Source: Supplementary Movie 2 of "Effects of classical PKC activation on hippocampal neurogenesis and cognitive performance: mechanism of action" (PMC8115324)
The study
The authors give mice ER272, a plant-derived 12-deoxyphorbol diterpene that can activate protein kinase C (PKC), and test its effects on neurogenesis and memory. In cultured cells they examine how it acts, including whether it affects release of growth factors.

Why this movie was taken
It belongs to the live-imaging test of growth factor shedding. Serum-starved HEK293T cells express the membrane-bound precursor of human TGFα, with mCherry in the outer (N-terminal) part and GFP at the inner (C-terminal) end. Cells here are treated with ER272 (5 µM in the matching figure); Movie 1 is the vehicle control. Colour is not raw fluorescence but the mCherry/GFP ratio, in an intensity-modulated display running from red (high) to blue (low); background is black. The ratio reports how much of the outer part remains with the inner part. Single panel, 180 frames. The figure covers 180 min of treatment; the frame interval, the frame at which ER272 was added and the scale are not stated for the movie.

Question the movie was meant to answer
Does the mCherry/GFP ratio in these cells change over time with ER272, and if so, when and where?

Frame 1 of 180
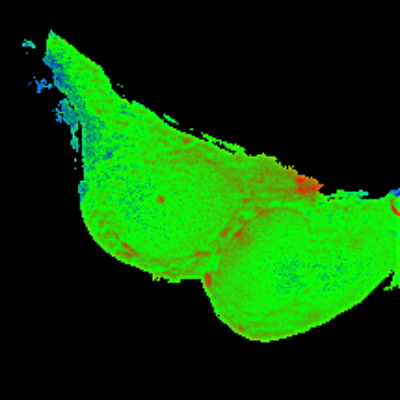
These HEK293T cells make proTGFα, a membrane-spanning precursor whose outer part carries mCherry and whose inner tail carries GFP. In other work, the precursor travels through the ER and Golgi to the plasma membrane, where metalloproteases, chiefly ADAM17, cut it just outside the membrane. The growth factor then leaves to activate EGF receptors, while the tail stays with the cell. PKC activation is known to stimulate this shedding, so if ER272 does so here, the mCherry/GFP ratio should fall, perhaps first at the cell surface. Serum starvation limits growth factor signals that would drive cleavage beforehand.

At the start, two large cells touch, with part of a third beside them, and most of their area holds a uniform middle ratio, suggesting that much of the precursor is still intact. The ratio is higher along the contact between the cells, in small internal spots and in one patch at the cell margin. These are probably membrane and vesicles rich in outer domain, possibly including mCherry persisting in acidic lysosomes, where GFP is quenched. It is lower along the outer flank of the tapered extension, which could mean basal shedding, but thin, dim edges also give unreliable ratios. One frame cannot show whether ER272 has acted yet.

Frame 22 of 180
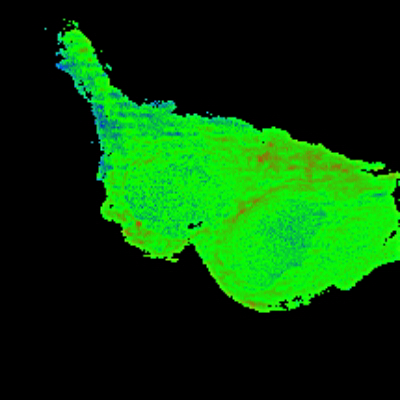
Both cells start to lose the outer part of proTGFα relative to its tail, but the shift is small and most of their area still holds a middle ratio. The drop is easiest to see over the broad oval centre of the lower cell, probably above its nucleus, and it builds gradually through this interval. The equivalent area of the upper cell falls by a similar amount, though its outline is fainter. ER and Golgi are sparse over a nucleus, so signal there may come mainly from plasma membrane, where shedding would show early. A focus shift could contribute. mCherry bleaching is a weaker explanation, because vehicle-treated cells in the companion movie show no early fall. The drift is still too small to establish a drug response.

The strongly outer-domain-rich patch at the upper cell's margin weakens and spreads, but perinuclear areas and the cell contact stay high, consistent with uncut precursor in secretory membranes. Meanwhile the upper cell narrows its extension, pulls in its free lower edge and spreads along its neighbour, probably through actin remodelling, which PKC can promote but motile cells also do unaided.

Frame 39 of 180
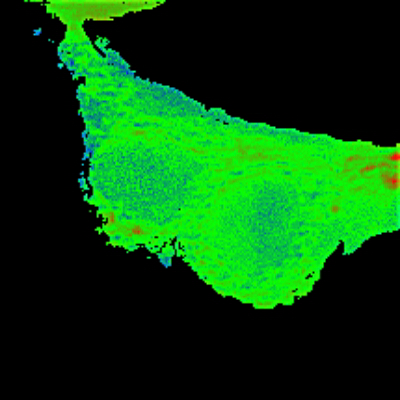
Both cells now hold less of the outer domain relative to the tail, which fits continuing loss of proTGFα's outer part, though modestly. The upper cell takes the lead over its probable nucleus, where the low-ratio oval becomes broader and more distinct, and a thin low-ratio sheet forms along the base of its extension. The lower cell's oval reaches its new level by about frame 25 and then holds steady, while the rest of that cell keeps drifting down.

The high ratio along the cell contact and in the nearby perinuclear region fades slightly, perhaps because uncut precursor is being depleted there or because the membranes rearrange. A few intense spots appear at the far end of the pair, and one in the lower cell. They are probably vesicles, possibly acidic ones that quench GFP, rather than newly intact precursor; in a similar neuregulin sensor, mCherry-only dots formed this way (PMC4929465).

Another cell meets the tip of the extension, with a higher ratio than these two. Uniform bleaching therefore explains the pattern less easily, but expression or thickness may differ between cells.

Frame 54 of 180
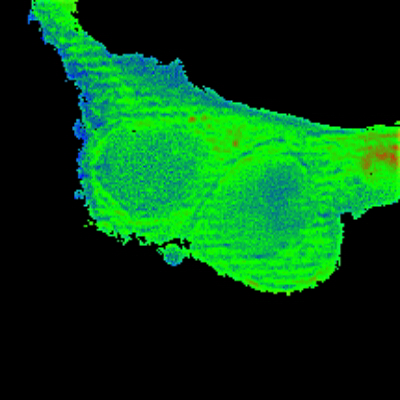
The two cells continue to lose the outer part of proTGFα relative to its tail, and the upper cell begins to fall faster from about frame 48. The lower cell's oval above its probable nucleus deepens mainly between frames 42 and 50. The upper cell's oval falls more slowly, while its thin flank drops clearly as it spreads a low-ratio sheet beside the extension. Such lamellae contain little ER or Golgi, so surface shedding would show strongly there, though dim signal could exaggerate it. Thin low-ratio arcs by frame 51 suggest a similar drop along the cell contact, unless they reflect movement between the two colour exposures.

The cell beyond the extension broadens against its tip through frame 49, still richer in outer domain than the pair, and is absent at frame 50, leaving a thin strand. Straight-edged cuts in nearby frames show that the display masks parts of this region, so the change need not be a real one-frame retraction.

Spots between the nuclei and at the pair's far end stay outer-domain-rich, probably Golgi or endolysosomes that surface proteases do not reach. The spot in the lower cell and those at the upper cell's free edge fade, as expected of moving vesicles. This uneven pattern cannot by itself assign the loss to ER272.

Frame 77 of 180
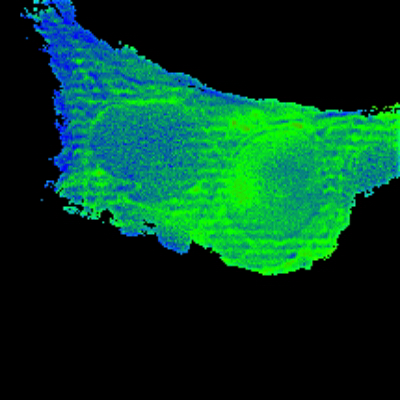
The upper cell keeps losing proTGFα's outer part relative to its tail nearly twice as fast as its neighbour, so a gap opens between the two. Its extension, outer flank and probable nuclear area fall together through this interval rather than one after another, and by frame 77 all are low. Shedding at the surface outpacing delivery of new precursor would lower them all, and thin edges still exaggerate the drop there.

The lower cell also continues to decline on average, but its central oval holds steady and becomes fainter against its surroundings. From about frame 65 an outer-domain-rich cap gathers beside its nucleus, facing the upper cell. This is probably Golgi or recycling endosomes holding uncut precursor, though cell thickening could contribute. Different rates in touching cells argue against uniform bleaching as the main cause.

The intense spots at the pair's far end mostly disappear by frame 69 as the ratio falls around them. They may have moved away or lost focus, but their loss weakens my suggestion that they were a store out of the proteases' reach.

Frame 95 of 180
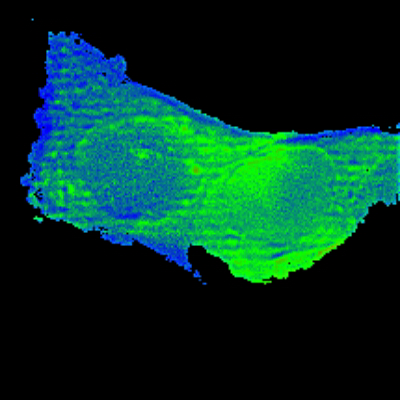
The upper cell's loss of proTGFα's outer part slows, almost stopping over its probable nucleus, while the lower cell continues to decline at least as fast as its neighbour. The difference between them therefore persists but stops growing. The upper cell may be nearer a balance between cleavage and delivery of new precursor, or simply have less intact precursor left to cut at its surface.

The upper cell also changes shape: its extension pulls back into view, mostly by frame 89, while its outer flank spreads as a ragged, low-ratio lamella and its free lower edge draws out a thin process. The cell that the extension had met lies out of sight, so the release itself is not seen. Actin remodelling probably drives this.

The lower cell's outer-domain-rich cap shifts, fades by frame 92 and returns by frame 95, partly overlapping the nuclear oval. That suits a mobile Golgi or endosomal cluster, or changing cell height.

A bulge at the upper end of the contact becomes strongly outer-domain-rich by frames 86 to 89, then flattens and is gone by frame 95. It is probably a ruffle or bleb carrying uncut precursor; its disappearance need not mean cleavage. The edge beside it becomes low-ratio, perhaps as the membrane thins.

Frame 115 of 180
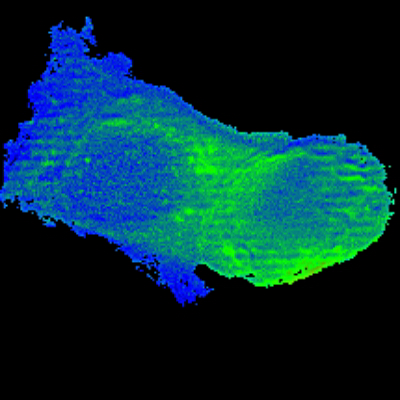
Both cells lose proTGFα's outer part at similar rates again. In the lower cell the fall becomes conspicuous because the outer-domain-rich cap fades from about frame 102 and the ratio over the probable nucleus then drops, most clearly from about frame 108. This cell has been declining throughout, so the gap between the neighbours reflects a slower loss rather than a late start, perhaps from differences in protease activity or precursor supply. The fading cap could mean that Golgi or endosomal stores are draining to the surface faster than synthesis refills them, or simply that they have dispersed. The cell's free margin opposite the process stays outer-domain-rich, so the loss remains uneven.

The upper cell's nuclear area resumes its fall and its perinuclear band drops too, leaving its highest ratio near the contact. It spreads its outer flank and broadens the free-edge process into a low-ratio, foot-like lamella. The lower cell instead pulls in its far end and rounds it, probably by actomyosin contraction, and it loses outer-domain signal even while its visible area shrinks. Whether PKC drives either shape change is unclear.

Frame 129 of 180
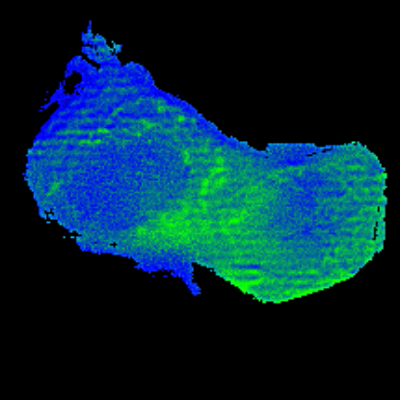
Both cells continue to lose proTGFα's outer part relative to its tail. In the lower cell the low-ratio oval over its probable nucleus deepens again after about frame 121, and its outer-domain-rich free margin weakens without disappearing. The upper cell also keeps falling over its probable nucleus at about the same pace as before, so cleavage still outpaces delivery of new precursor there.

Near the contact, outer-domain-rich spots persist, and a patch beside the upper cell's nucleus enlarges from about frame 124 to 129. Secretory or endosomal membranes probably gather there, though cell thickening could contribute; either way, the stores are not simply draining.

The upper cell now reverses its spreading. Its pointed outer corner rounds up after about frame 122, its flank smooths, and its foot-like process narrows. The low-ratio strands left beside the shrinking extension resemble retraction fibres, suggesting that adhesions release under actomyosin tension. Outer-domain signal falls here while the cell retracts, so spreading alone does not set the pace of loss.

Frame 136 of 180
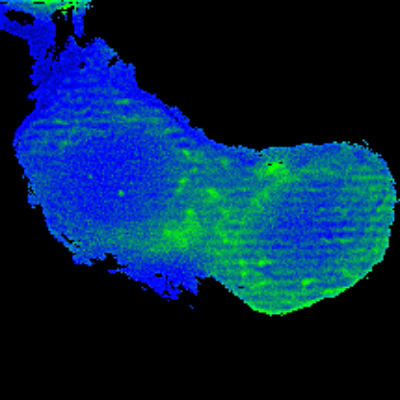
The upper cell loses still more of proTGFα's outer part relative to its tail, at its fastest pace over the probable nucleus, where the low-ratio area deepens and widens. The lower cell falls too, with a deeper oval, while its free margin and a band beside the nucleus remain relatively outer-domain-rich, perhaps holding uncut precursor. A simultaneous drop in touching cells could mean that cleavage speeds up in both, but the interval is short and a small focus change could steepen it.

The upper cell also resumes spreading, so its rounding was brief. Another cell appears beyond its extension at frame 130, and thin low-ratio membrane progressively fills the gap between them. Either cell, or both, could be building these lamellae. The foot-like process becomes ragged, then broadens again by frame 136.

The perinuclear patch near the contact condenses at frame 131, disperses and tightens again at 135, as a mobile Golgi or endosomal cluster might. A small outer-domain-rich spot, probably a vesicle, shifts from the nuclear edge to a position over the nucleus.

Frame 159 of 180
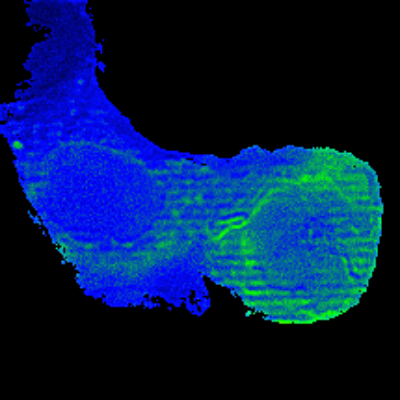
The upper cell loses outer-domain signal in the stores that had stayed rich, so its proTGFα pool now looks depleted well beyond the thin edges. Its juxtanuclear patch near the contact is still strong at frame 143 and fades abruptly by about 145 to 147. The band toward the extension falls by frame 159, leaving only a thin, slightly richer rim around the probable nucleus, likely ER or nuclear envelope. Cleavage outpacing resupply would explain this, though flattening of the cell or movement of the stores may disperse the signal too, and a loss this quick in one place suits movement.

The lower cell's decline slows and then pauses: its average ratio levels off from about frame 150, with only a very small rise over its probable nucleus, and its free margins stay relatively outer-domain-rich. Resupply, slower cleavage or rounding could offset the loss. A pause in one cell while its neighbour keeps falling is hard to explain by uniform bleaching.

The upper cell's link to the cell beyond breaks by frame 139. Its extension then pushes out again, broadening by frames 151 to 159 into a very dim, low-ratio lamella, probably driven by actin. Isolated outer-domain-rich spots, probably vesicles, come and go in it.

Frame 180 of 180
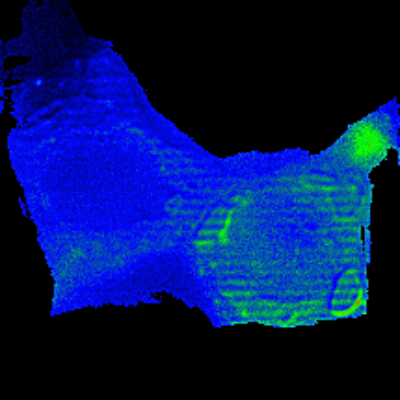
The upper cell ends the movie with proTGFα's outer part low almost everywhere. The rim around its probable nucleus breaks up and largely fades by frame 180, leaving weak patches near the contact and toward the foot, so its secretory stores now look depleted too. The cell is close to the bottom of the display range, so further loss could hardly show. The lower cell's pause ends: its average falls again from about frame 167, with its upper margin and the band beside the nucleus losing outer-domain signal, though it still holds more than its neighbour.

The lower cell also flattens and squares off. From frame 172 small outer-domain-rich fragments lie beyond its upper corner, and by about frame 177 a process joins that corner to something beyond, either its own protrusion or an arriving cell. The rich mass there may be uncut precursor in thick membrane. Paired high and low arcs around ring-shaped structures probably mark ruffles or vacuoles moving between exposures, not local cleavage.

Overall, the sustained fall fits ER272-stimulated shedding. Vehicle-treated cells in the companion movie keep nearly the same ratio over the same number of frames, which makes basal shedding and bleaching poor explanations, although that movie also follows only two cells. PKC's role is untested here.

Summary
These HEK293T cells make proTGFα, whose outer part can be cut off at the cell surface while the GFP-tagged tail stays behind. In other work, PKC activation stimulates this cut, chiefly through ADAM17. At frame 1 the two main cells hold a fairly even middle ratio, higher at their contact and in small internal spots. Both then lose outer-domain signal gradually from early on. The upper cell falls faster between about frames 48 and 77, which opens a gap; afterwards both decline at broadly similar average rates. The upper cell slows around frames 77 to 95, drops again by frame 136, loses its contact-side store at about frames 143 to 147, and is low almost everywhere by frame 180. The lower cell pauses at about frames 150 to 165, then falls again. Cleavage outpacing delivery of new precursor would explain this. Meanwhile the upper cell repeatedly withdraws and extends thin lamellae, probably by actin remodelling.

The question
Yes, the mCherry/GFP ratio falls. On a scale from 0 (lowest display ratio) to 1 (highest), the average over all cells in view goes from about 0.52 to 0.11 in a nearly steady decline (about 0.41 near frame 55, 0.30 near 95, 0.21 near 135). This scale follows display colour, so it is not a true ratio and flattens near the bottom. The upper cell goes from about 0.49 to 0.06 and the lower from 0.55 to 0.20. The extension and outer flank start low, but they then fall alongside the nuclear area rather than before it; the contact-side stores fall last. Vehicle-treated cells in the companion movie stay at about 0.55 to 0.53 over 180 frames, so bleaching or basal shedding is unlikely to explain the loss. This supports an ER272 effect, but each movie follows only two cells, the addition frame is unknown and neither PKC nor a protease is blocked. A sister study of the same design imaged every minute and saw the TGFα sensor's ratio fall with the PKC activator PMA but not with vehicle (PMC7176668). At one frame per minute, which is likely but not stated here, this decline lasts about three hours.

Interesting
First, touching cells lose outer domain at different rates: the gap opens between about frames 48 and 80 and then roughly persists, although both decline from early on. They may differ in ADAM17 activity, PKC signalling or precursor supply. I am confident of the difference, not its cause. Many cells could be tracked with a PKC activity reporter, with and without ADAM17 inhibition.

Second, outer-domain-rich membranes beside the nuclei fade, return and shift (frames 65 to 143) before the upper cell's contact-side patch is largely lost by frame 147. Golgi or endosomal stores may be feeding the surface. I am moderately unsure, since cell height also changes. Golgi and endosome markers, and blocking secretion or synthesis, would test it.

Third, the upper cell spreads more and loses more, its visible area growing by roughly two thirds. Yet the lower cell falls steadily while its area shrinks (about frames 73 to 113), and the upper cell keeps falling while it retracts (frames 115 to 129). Spreading is therefore not required for the loss, though it may add to it by exposing precursor or by thinning the signal. An uncleavable proTGFα and actin inhibitors could separate these.

